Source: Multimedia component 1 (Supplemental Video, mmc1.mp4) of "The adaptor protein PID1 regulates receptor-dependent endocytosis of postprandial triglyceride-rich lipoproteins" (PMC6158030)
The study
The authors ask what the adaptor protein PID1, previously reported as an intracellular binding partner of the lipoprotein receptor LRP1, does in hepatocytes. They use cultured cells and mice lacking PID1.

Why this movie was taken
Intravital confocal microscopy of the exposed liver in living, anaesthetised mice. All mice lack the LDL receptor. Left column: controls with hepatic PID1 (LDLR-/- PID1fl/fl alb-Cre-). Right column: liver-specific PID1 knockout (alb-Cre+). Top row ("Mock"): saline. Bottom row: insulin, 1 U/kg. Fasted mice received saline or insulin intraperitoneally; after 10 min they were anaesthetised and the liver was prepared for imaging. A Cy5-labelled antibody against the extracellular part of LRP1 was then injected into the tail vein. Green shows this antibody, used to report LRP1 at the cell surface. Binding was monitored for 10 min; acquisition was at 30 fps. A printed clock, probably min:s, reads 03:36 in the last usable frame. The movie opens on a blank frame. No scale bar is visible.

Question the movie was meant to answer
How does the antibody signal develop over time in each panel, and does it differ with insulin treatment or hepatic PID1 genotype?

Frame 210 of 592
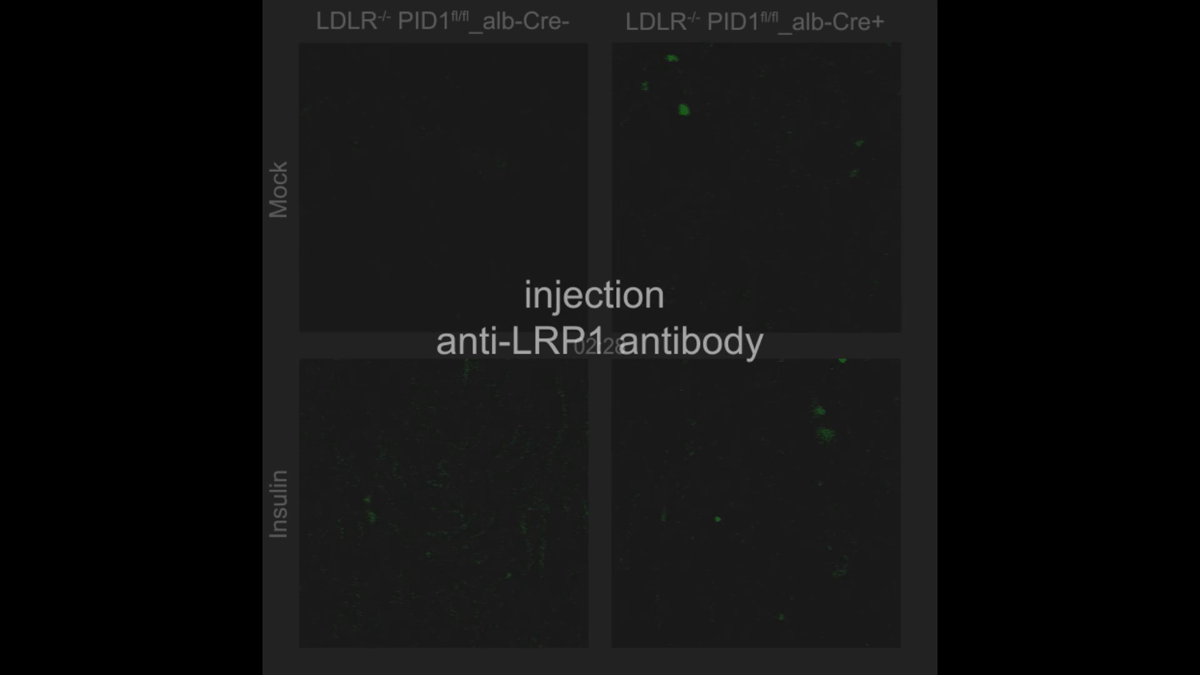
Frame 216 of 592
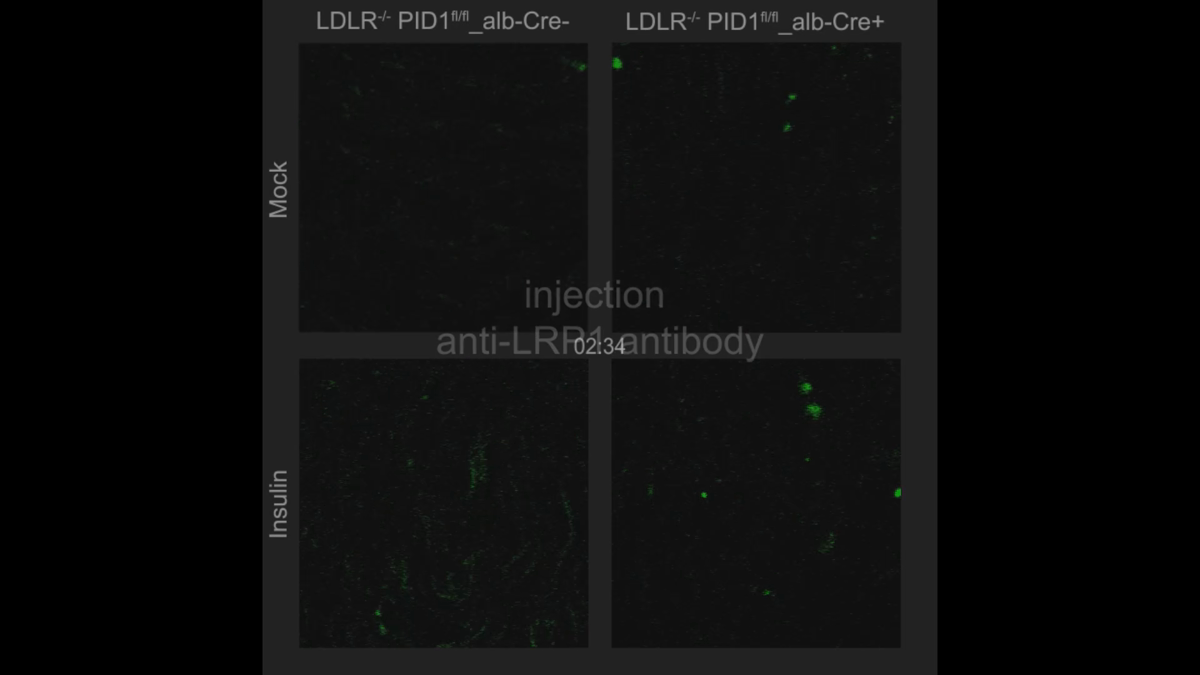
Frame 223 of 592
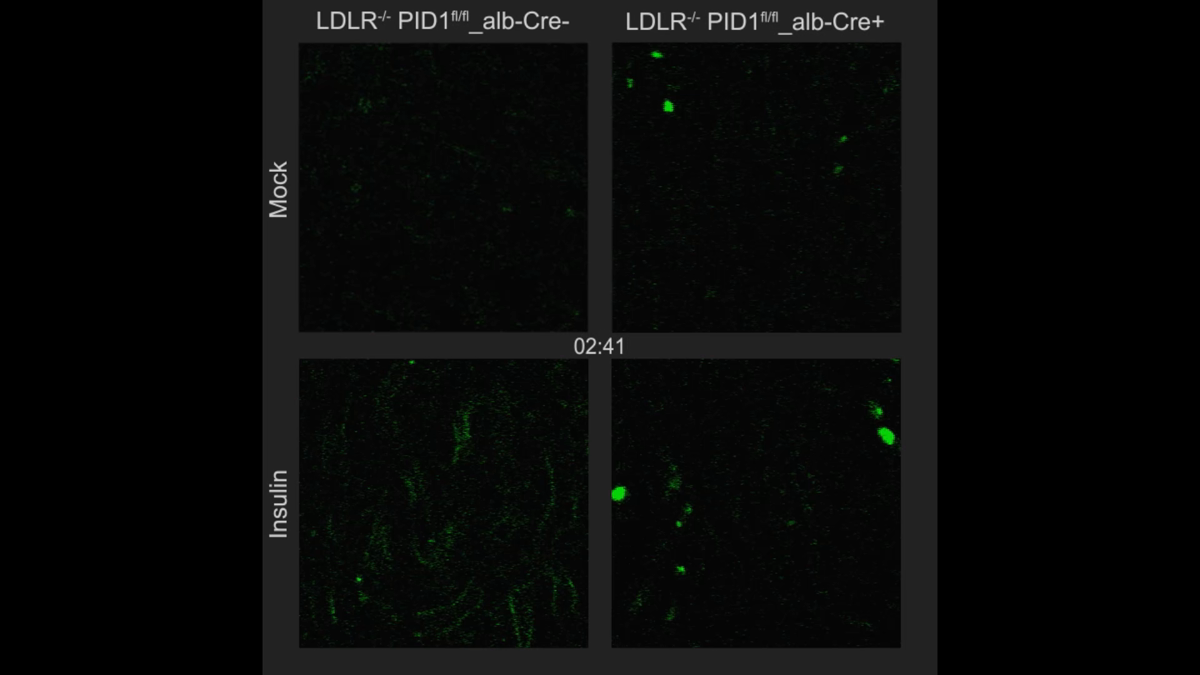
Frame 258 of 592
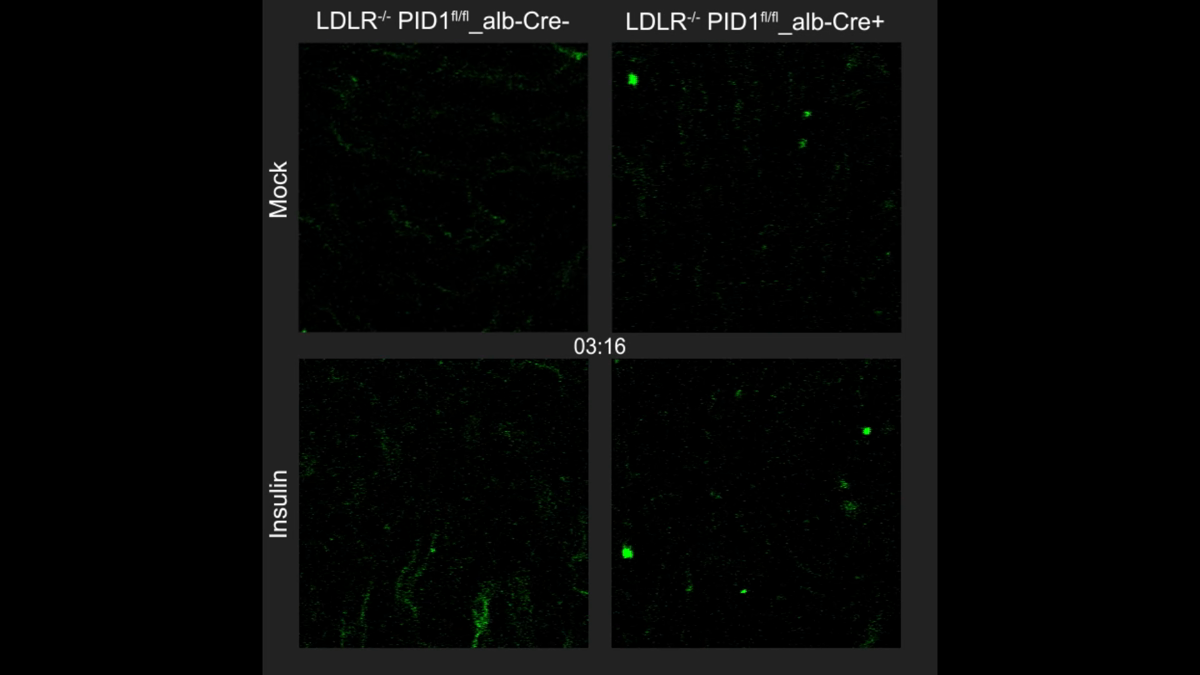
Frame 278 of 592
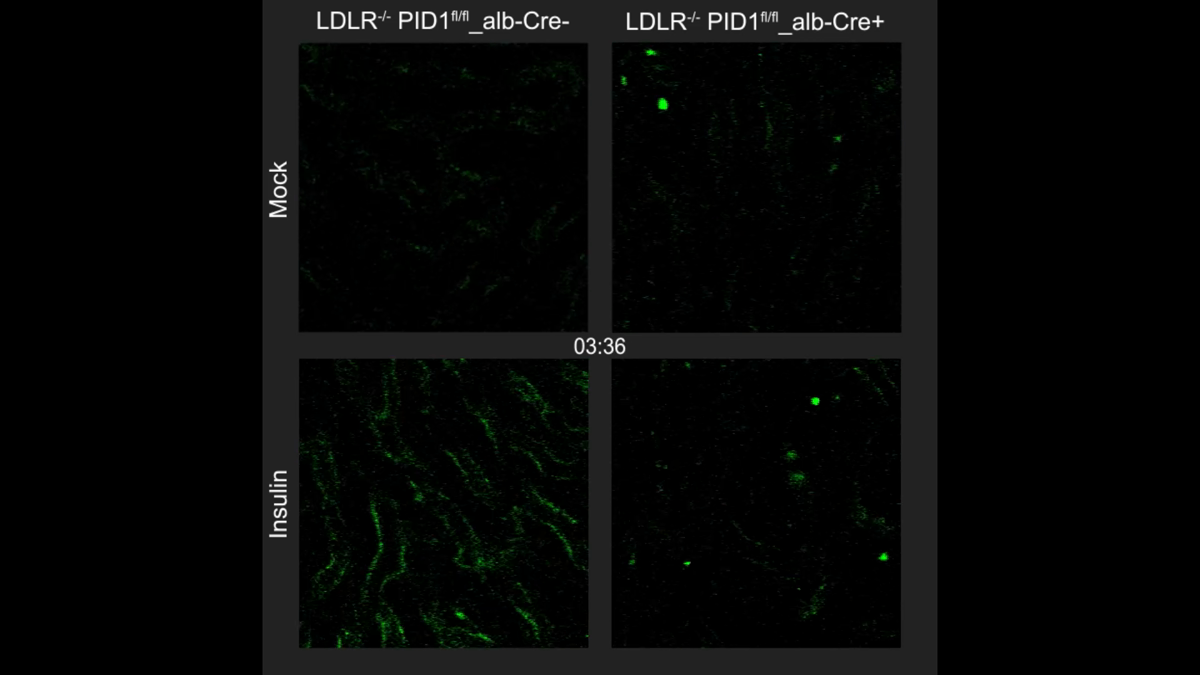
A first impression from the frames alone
Insulin raises wall label only where hepatocytes keep PID1; the amount changes, not the timing in controls. Seen in frames: strands are faint at 02:28, clearer at 02:41 and form a wide network by 03:36, while the other panels show at most faint strands. Measured in my summary, beyond these sheets: panel brightness near 07:00-07:30 is about six times the saline control and four times either knockout, yet both controls reach half of their own final level at about 04:05-04:10. Known principle: when antibody is in excess, the binding half-time does not depend on receptor number; if the liver were depleting the antibody, the receptor-rich liver should plateau sooner. Inference: equal timing with unequal height fits more accessible LRP1 and not earlier delivery. It does not fit PID1 acting only as a retention factor, because the knockout should then be high without insulin. One field per mouse, with unknown dose and display scaling, keeps this provisional.

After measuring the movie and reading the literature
Insulin boosts liver receptor labelling when PID1 present
In this movie the one insulin-treated liver that keeps PID1 gains several times more LRP1-antibody label on its sinusoid walls than the other three livers, as the authors already report; the added claim of equal timing holds only for some ways of measuring and cannot tell more receptor from more antibody delivered.

Several tests needed for a causal claim cannot be run: replicate mice, an isotype antibody, a plasma antibody trace and raw intensities. The movie has one field from one liver per group, and no other movie exists.

Hepatocytes keep part of their LRP1 inside the cell and expose it after insulin. The movie asks whether PID1 matters for this, using an injected fluorescent antibody intended to label exposed receptor.

The height difference is in the pixels. Sinusoid borders light up in the insulin-treated control and more faintly in the other three livers. At 07:00-07:29 its panel mean is 5.9 times the saline control and 4.1-4.4 times the knockouts, matching the reader. The factor is soft: bright strands give 4.2 and about 2.6, later windows less, and background is clipped below black with unequal noise between panels. A rough correction leaves about twofold. The direction held in every metric and window.

The timing claim holds less well. The two controls reach half height 1 s apart by one measure, but 11-14 s apart by others and 33-34 s apart when the latest plateau is used, with the last interval excluding zero. A matched filter even reversed the order, though it was unreliable. Both knockouts rise later, but one of these delays includes a field shift.

Even equal timing would not settle the cause. Equal half-times imply excess antibody only if every wall sees it promptly. The dose was 100 ug, but local concentration is unknown, and the rise is slow and, by two of three measures, better fitted by a sigmoid than by simple binding. Arrival could set the timing in all livers, and a better-supplied liver could be brighter on the same schedule. The better argument against delivery is the source's isolated hepatocytes, where insulin moves LRP1 to the surface only with PID1 (Fig. 3C). Nor does a dim knockout refute the authors, who combine lost retention with shedding and reduced total LRP1, although that reduction, to about 0.65, may not account for the whole deficit (inference).

The authors state the height result and show it in Fig. 4D. No curves or half-times were found in the paper. Insulin-driven LRP1 translocation, and its failure with NPxY mutants, are known elsewhere. What remains new is approximate timing from four livers, too weak to bear a mechanism.

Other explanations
1. More antibody delivered, better perfusion or easier access in that one animal. For: n=1, no vessel or plasma signal, and delivery could change height without changing timing. Against: Fig. 3C, isolated cells. About 15% as main cause; untested in the movie.
2. Focus, field choice, laser or display scaling. For: breathing and field shifts, clipped black, noise 1.5-fold higher in the insulin control than control saline. Against: order holds in every window and metric, and a 1.5-fold gain cannot give all of the difference. About 15% as main cause; very likely affects the factor.
3. Reader's kinetic argument (equal timing, so excess antibody and more receptor). For: 1-14 s apart with the 07:00-07:29 and 05:38-06:08 plateaus. Against: 33-34 s apart with the late plateau; a slow rise, fitted better by a sigmoid than by an exponential in the insulin control for 2 of 3 measures and equally for the third, suggests arrival- or access-limited filling, in which timing says little about receptor number. Not supported as proof.
4. Reader's claim that the dim knockout rules out PID1 as only a retention factor. The authors' model already adds shedding and lower total LRP1 (about 0.65 of control, Fig. 4C). For the reader: 0.65 alone would not obviously give the deficit. Untested here.

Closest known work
Nearest: PMC6158030 (opened), the source: same experiment, height order and explanation; it lacks time curves. What is left as new is only the approximate half-rise times, from 1 liver per group.
PMC3368875 (opened, passages): insulin moves LRP1 to the plasma membrane in primary hepatocytes (liver membrane extracts were also blotted), inefficiently with an NPxYxxL mutant; no PID1, no intravital kinetics.
PMC7859857 (opened, passages): insulin did not raise surface LRP1 of the distal NPxY mutant; no PID1 mention found, no intravital kinetics seen in the passages.
PMC9800720 (search abstract only, not opened): intravital targeting kinetics of mannose-receptor nanobodies in tumours; different receptor and tissue.

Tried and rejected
A check gave no output; its analysis was rerun as checks. Matched filtering failed where fields changed (control+insulin fell to 0.2 late; knockout+insulin stepped at 05:23) and put control+insulin later (4:41) than control saline (4:16), against the panel-mean order. Saturation and duplicated frames as causes: rejected. Onset under the fading injection title was too noisy to date. My earlier wording of a 40-75 s knockout delay was too narrow for the full set of windows and metrics and is replaced. Searches found no published intravital anti-LRP1 binding curve in liver.

